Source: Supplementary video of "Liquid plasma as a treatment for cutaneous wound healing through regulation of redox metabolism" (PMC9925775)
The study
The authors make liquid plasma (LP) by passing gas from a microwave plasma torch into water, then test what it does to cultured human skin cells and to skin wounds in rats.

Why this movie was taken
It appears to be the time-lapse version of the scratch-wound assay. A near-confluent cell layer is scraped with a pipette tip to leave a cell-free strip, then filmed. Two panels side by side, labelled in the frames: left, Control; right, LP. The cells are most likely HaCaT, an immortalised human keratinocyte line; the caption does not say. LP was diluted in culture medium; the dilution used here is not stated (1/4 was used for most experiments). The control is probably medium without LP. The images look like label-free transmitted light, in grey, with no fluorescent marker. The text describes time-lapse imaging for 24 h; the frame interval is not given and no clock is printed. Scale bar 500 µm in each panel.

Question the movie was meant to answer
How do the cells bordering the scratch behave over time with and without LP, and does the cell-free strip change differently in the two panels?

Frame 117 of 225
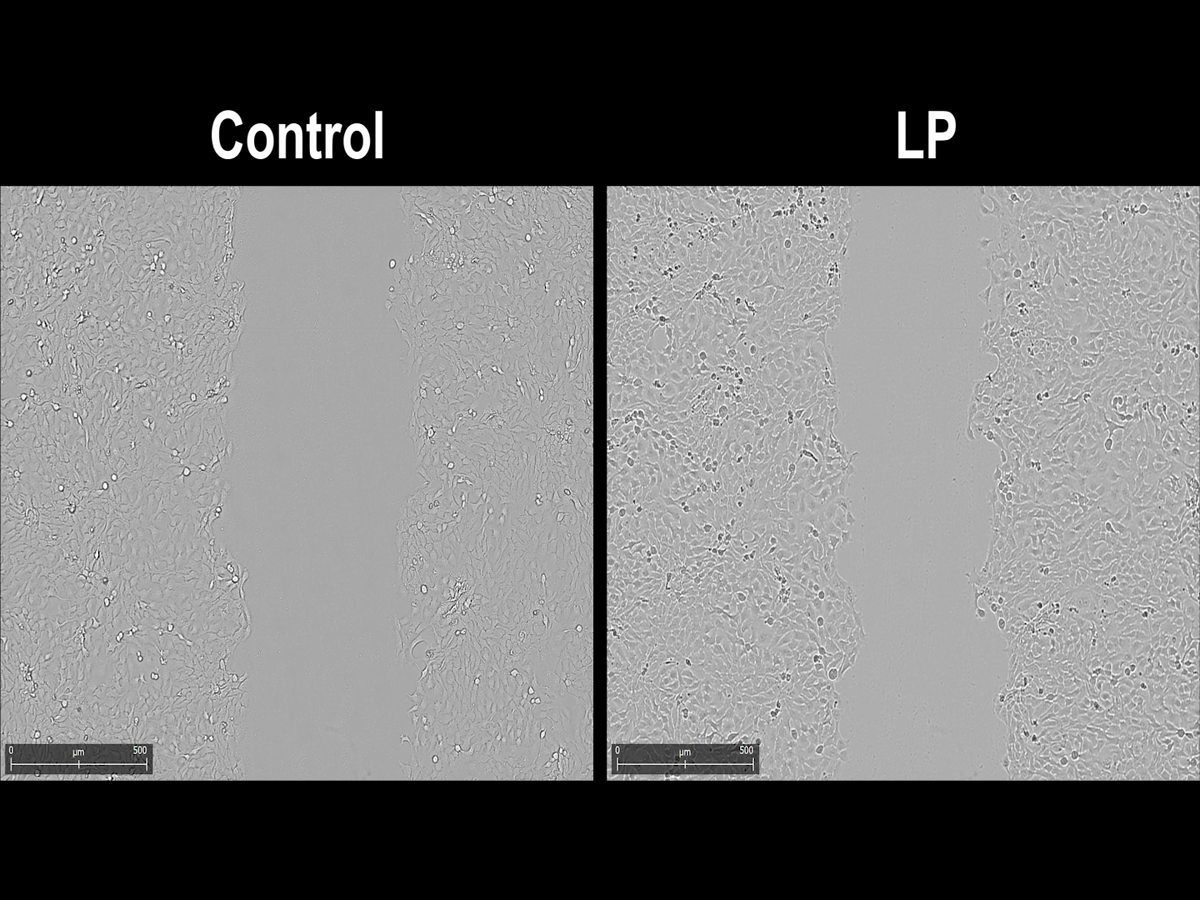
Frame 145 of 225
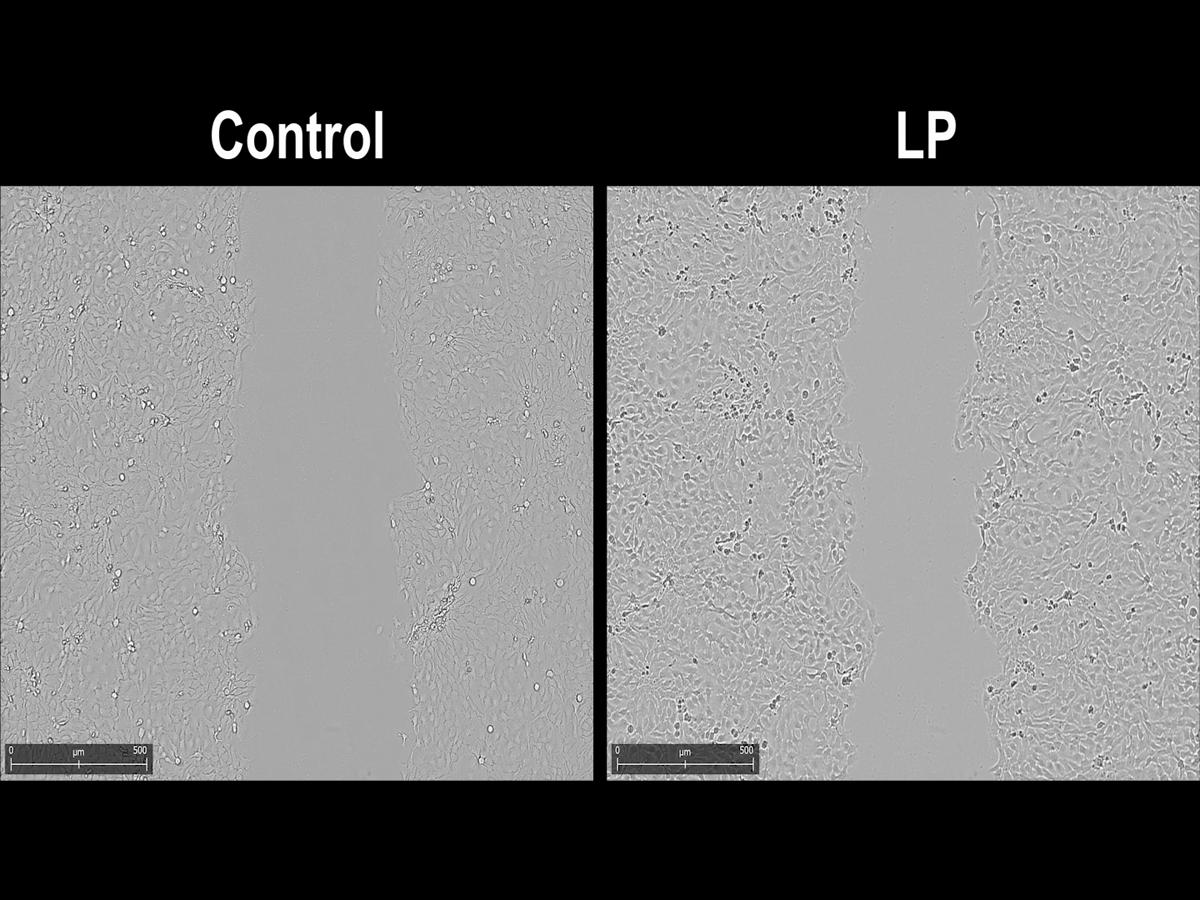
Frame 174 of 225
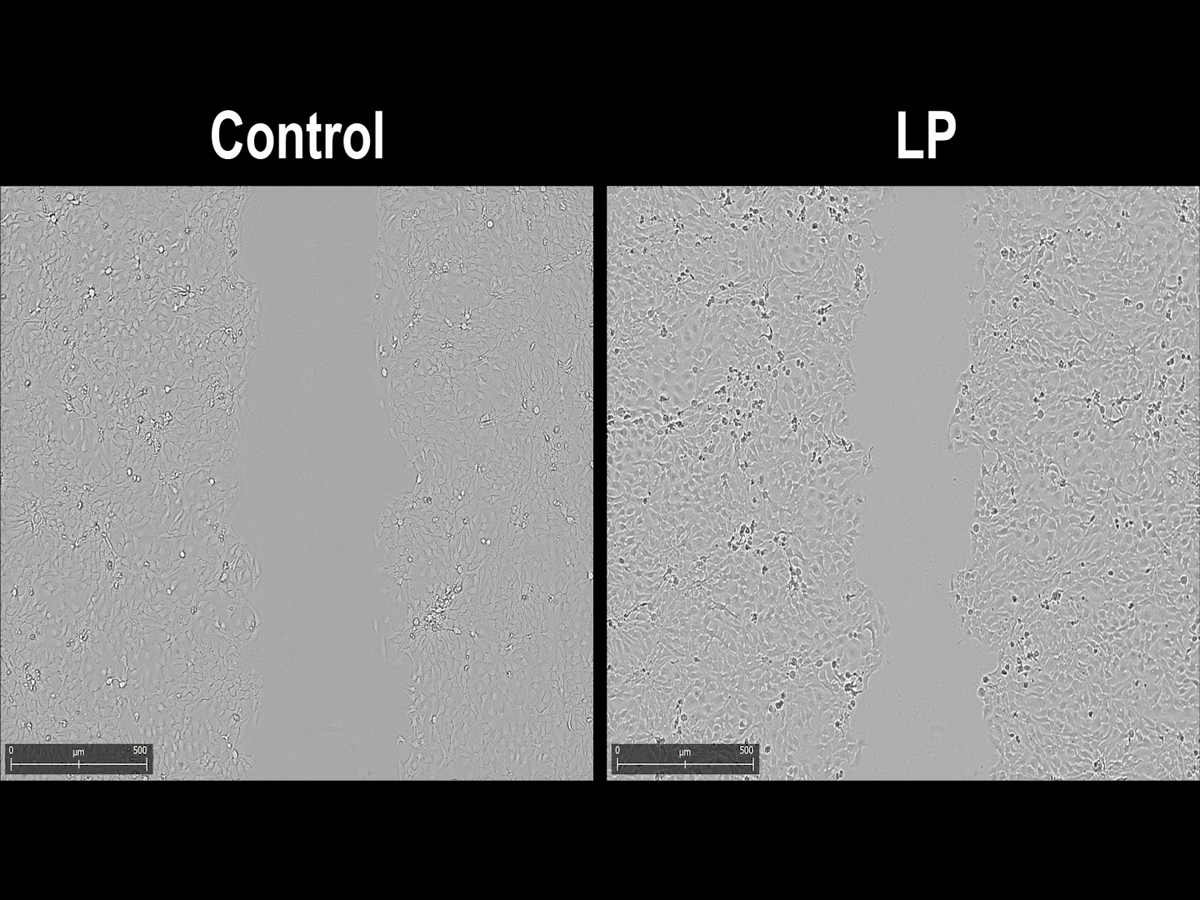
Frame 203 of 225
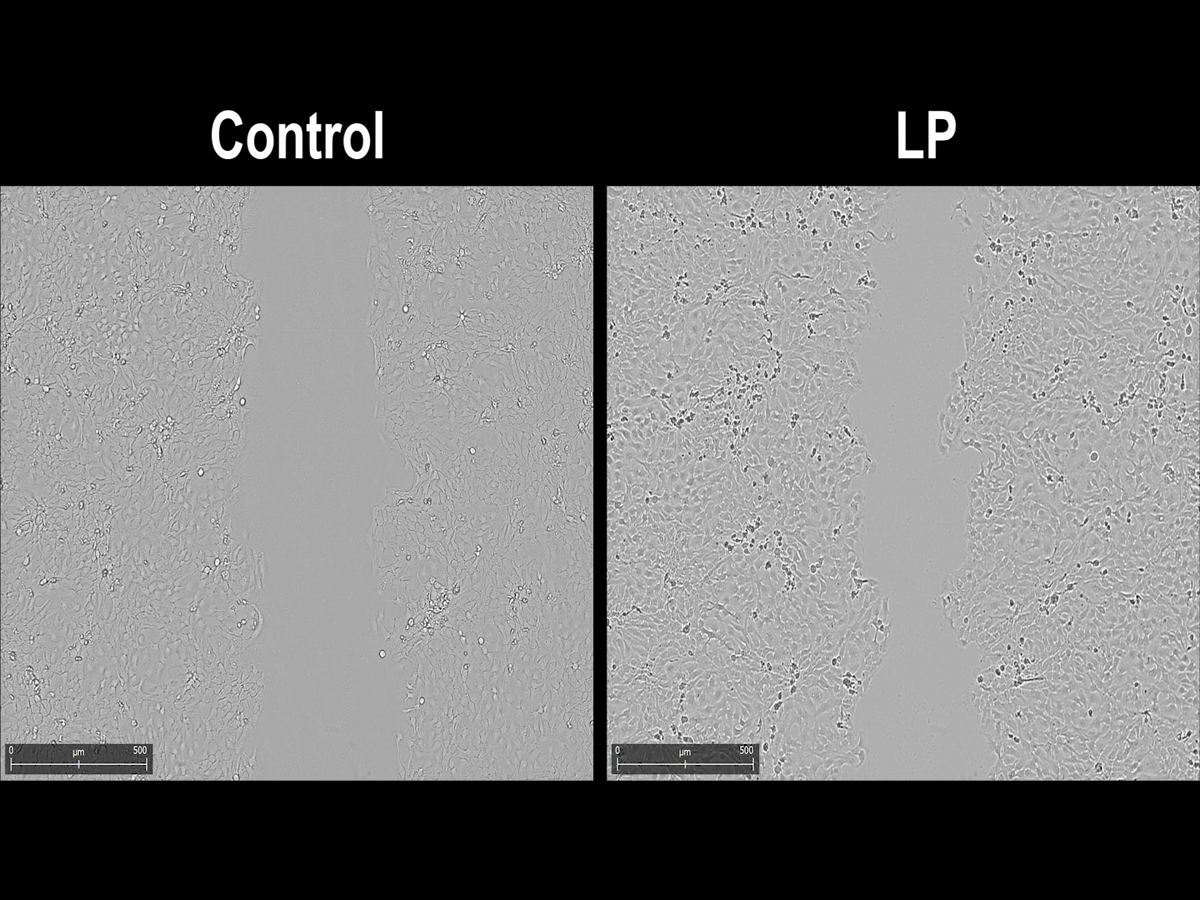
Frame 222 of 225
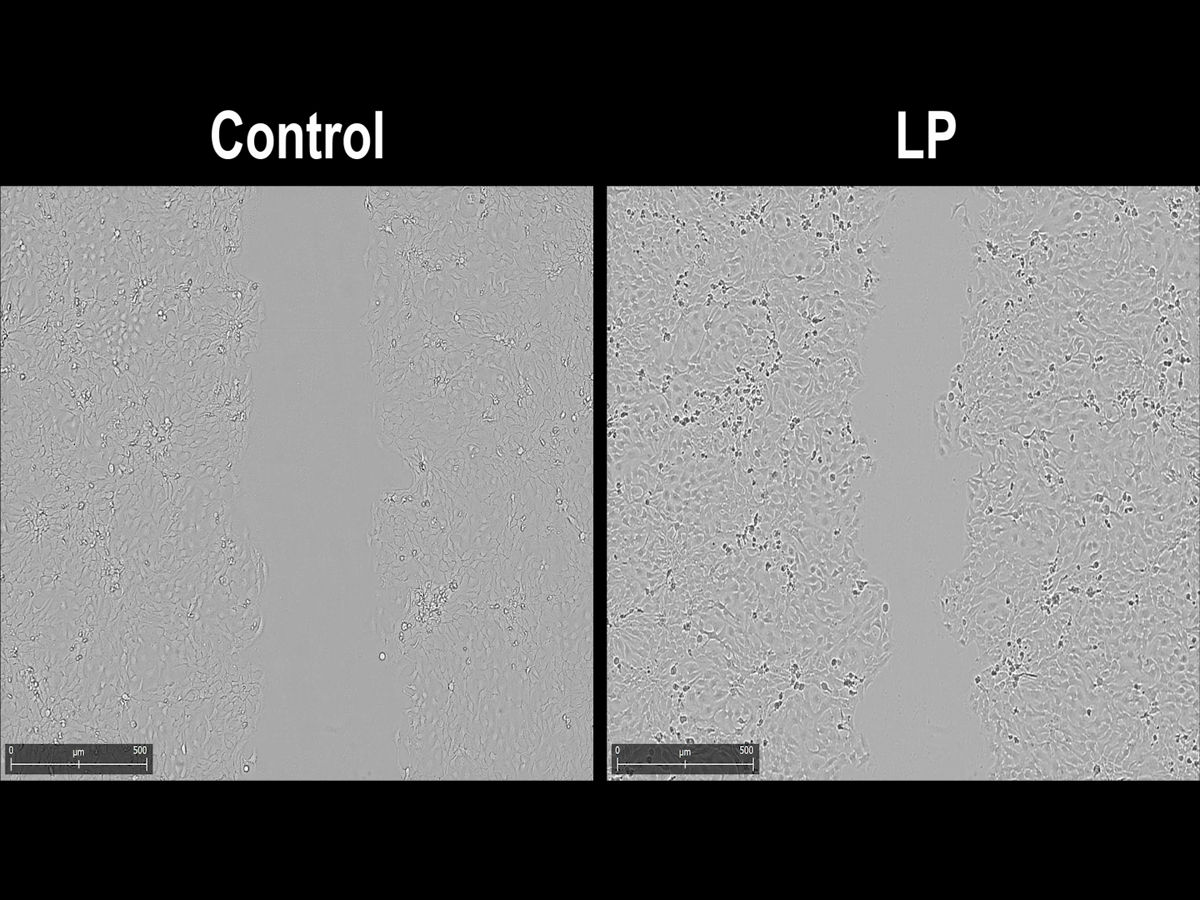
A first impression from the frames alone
Several separate, long-lived star-shaped cell foci with neighbours radiating from them form across the control sheet. Seen: besides the one large ridge in the notes, several small foci appear, each a compact bright centre with elongated cells pointing toward it. One star-shaped focus can be followed from about frame 145 to 215 or later, keeping its identity and drifting only slightly. Others appear behind the upper margin, near the notch, and in the opposite bulge. Established: confluent sheets can form contractile foci, aster-like orientation defects, extrusion sites or stratifying mounds. Inference: the sheet may be breaking up into regularly spaced tension or compression centres as it crowds, so the ridge would be one large case of a general pattern. Individual dying cells would be expected to leave sooner, but a retained corpse with neighbours closing around it is possible.

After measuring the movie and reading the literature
Skin-cell sheets form star-shaped pile-up points in time
Behind the scratch, cultured human skin cells gather over about a day into scattered clumps, and around roughly a fifth of these the neighbouring cells point inward like a star, with or without the plasma-treated water.

Cause is untested here: there is no actin, myosin, death marker or depth image, and the one test of whether stars seed pile-ups came out against it. What can be said concerns pattern.

A keratinocyte sheet is usually pictured as flat paving sliding into a scratch. In this movie the paving also gathers into scattered clumps, and some look like stars, with neighbours pointing at the centre. One rosette at the far left can be followed from frame 59 to the end, about 17 h, with radial order at the 99th-100th percentile from frame 107. The ridge, the notch focus and one left-hand cluster behave similarly. The small star that first drew attention is more like a single refractile cell with arms and has no wide radial order.

Any sheet of elongated cells contains stars by chance, and overall stars are no commoner than tangential patterns and do not outlive them. The useful question is whether stars sit on clusters. In the first 7 h they do not. From about 8 h in control, and clearly from about 15 h in LP, they do, even with the rounded cells masked out. At the end 11 of 49 control and 9 of 51 LP clusters lie in the most radial 5% of the sheet, against about 2.5 expected, and 1 and 0 in the most tangential 5%. The association is real, grows with time and appears in both panels, but covers about a fifth of clusters.

Tissue around the foci spreads less than around random points (p = 0.007 control, 0.02 LP), though it moves inward at only 14 of 31 and 7 of 35 foci. Radial order leads clusters at one lag of four tested, yet stars without clusters gain no more cluster material than tangential points. So stars and clumps form together; which comes first is open. Cells drawn toward growing pile-ups fit best, and retained dead cells with neighbours closing in remain a serious rival. Regular spacing and a sheet breaking up are not supported.

The source paper, as far as it could be read, does not mention foci; the image of Supp. Fig. S5 could not be displayed. Its control is half water, so no undiluted sheet is available for comparison. HaCaT sheets are already known to self-organise into dense, stratified spots needing adherens junctions and myosin. This is best read as an early case of that, with the radial orientation around some foci as the added detail. Caspase, F-actin and z-stacks on the same foci would decide between pile-up and corpse.

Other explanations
1. Retained dead or extruded cells with neighbours closing around them (about 0.3). For: cores are rounded refractile bodies; stars do not predict later clusters; the small star looks like one body with about 6 arms. Against as a full account: order extends to 118 µm with blobs masked and foci spread less than random. Not excluded; no death marker.
2. Debris resting on the sheet (about 0.03). Against: persistent sites and radial order in the sheet itself.
3. Chance orientation (about 0.02 for the population). For: stars equal whirls overall, so any single star could be chance. Against: late coupling in both panels.
4. Halo, contrast or focus (about 0.05). Panels have opposite contrast, yet the result holds with blobs masked; control sharpness is roughly flat from about frame 78 while coupling grows.
5. Orientation defects as the initiating cause (about 0.08). The forward test came out against it; defect charge was not mapped.
6. Effect of LP: excluded as the sole cause, since both panels show it. Both wells also hold half-diluted medium (control DI water 1/2, LP 1/2), which could contribute and has no undiluted comparison.

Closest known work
Nearest opened: PMC11258421 (passages read; Life Sci Alliance 2024). HaCaT sheets self-organise into high- and low-density areas; dense areas are compact and stratified; phase-contrast time-lapse shown; serum starvation promotes it; blebbistatin, E-cadherin antibody or alpha-catenin knockout disrupts it. Same: cell line and dispersed dense foci in a uniform sheet. Different: patterned by day 4 rather than within about 8-15 h, regular spacing, no scratch. Left as new: the measured radial orientation of neighbours around some foci, not found in the passages I searched; its figures and videos were not seen, so it could be visible there.
PMC13768340 (passages read; Nat Commun 2026): MDCK stratification begins at dispersed sites and grows; topological defects named as possible nucleation sites. Different cell type; no asters measured in the passages read.
Abstract only: PMC10019763 (defects and multilayering in myoblasts); PMC8478414 (radial alignment in confined fibroblasts); PMC7810754 (lamellipodia and actin cables around apoptotic extrusions).
Not openable: PMC5439518 and PMC7612693, cited by the above for defects, extrusion and tissue stress.

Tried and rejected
- Stars commoner than tangential patterns over the sheet: no.
- Fixed blob threshold: LP coupling weak because its dark bodies masked too much; replaced by a matched threshold.
- Stars longer-lived than tangential peaks: no.
- Regular spacing: 1 of 6 tests.
- Flow-divergence lag: strong, but appearing and vanishing blobs bias flow; replaced by the annulus test.
- Stars precede clusters: a first onset count, 17 of 23 foci, chose foci by final cluster density and used masked S; recounted with unmasked S and with star-chosen sites it weakened to 10 of 22 in control and 13 of 21 in LP, the two selections pooled and overlapping (wrongly additive, so only indicative).
- Stars predict later clusters: no.
- Control-only pattern: rejected, LP shows it.

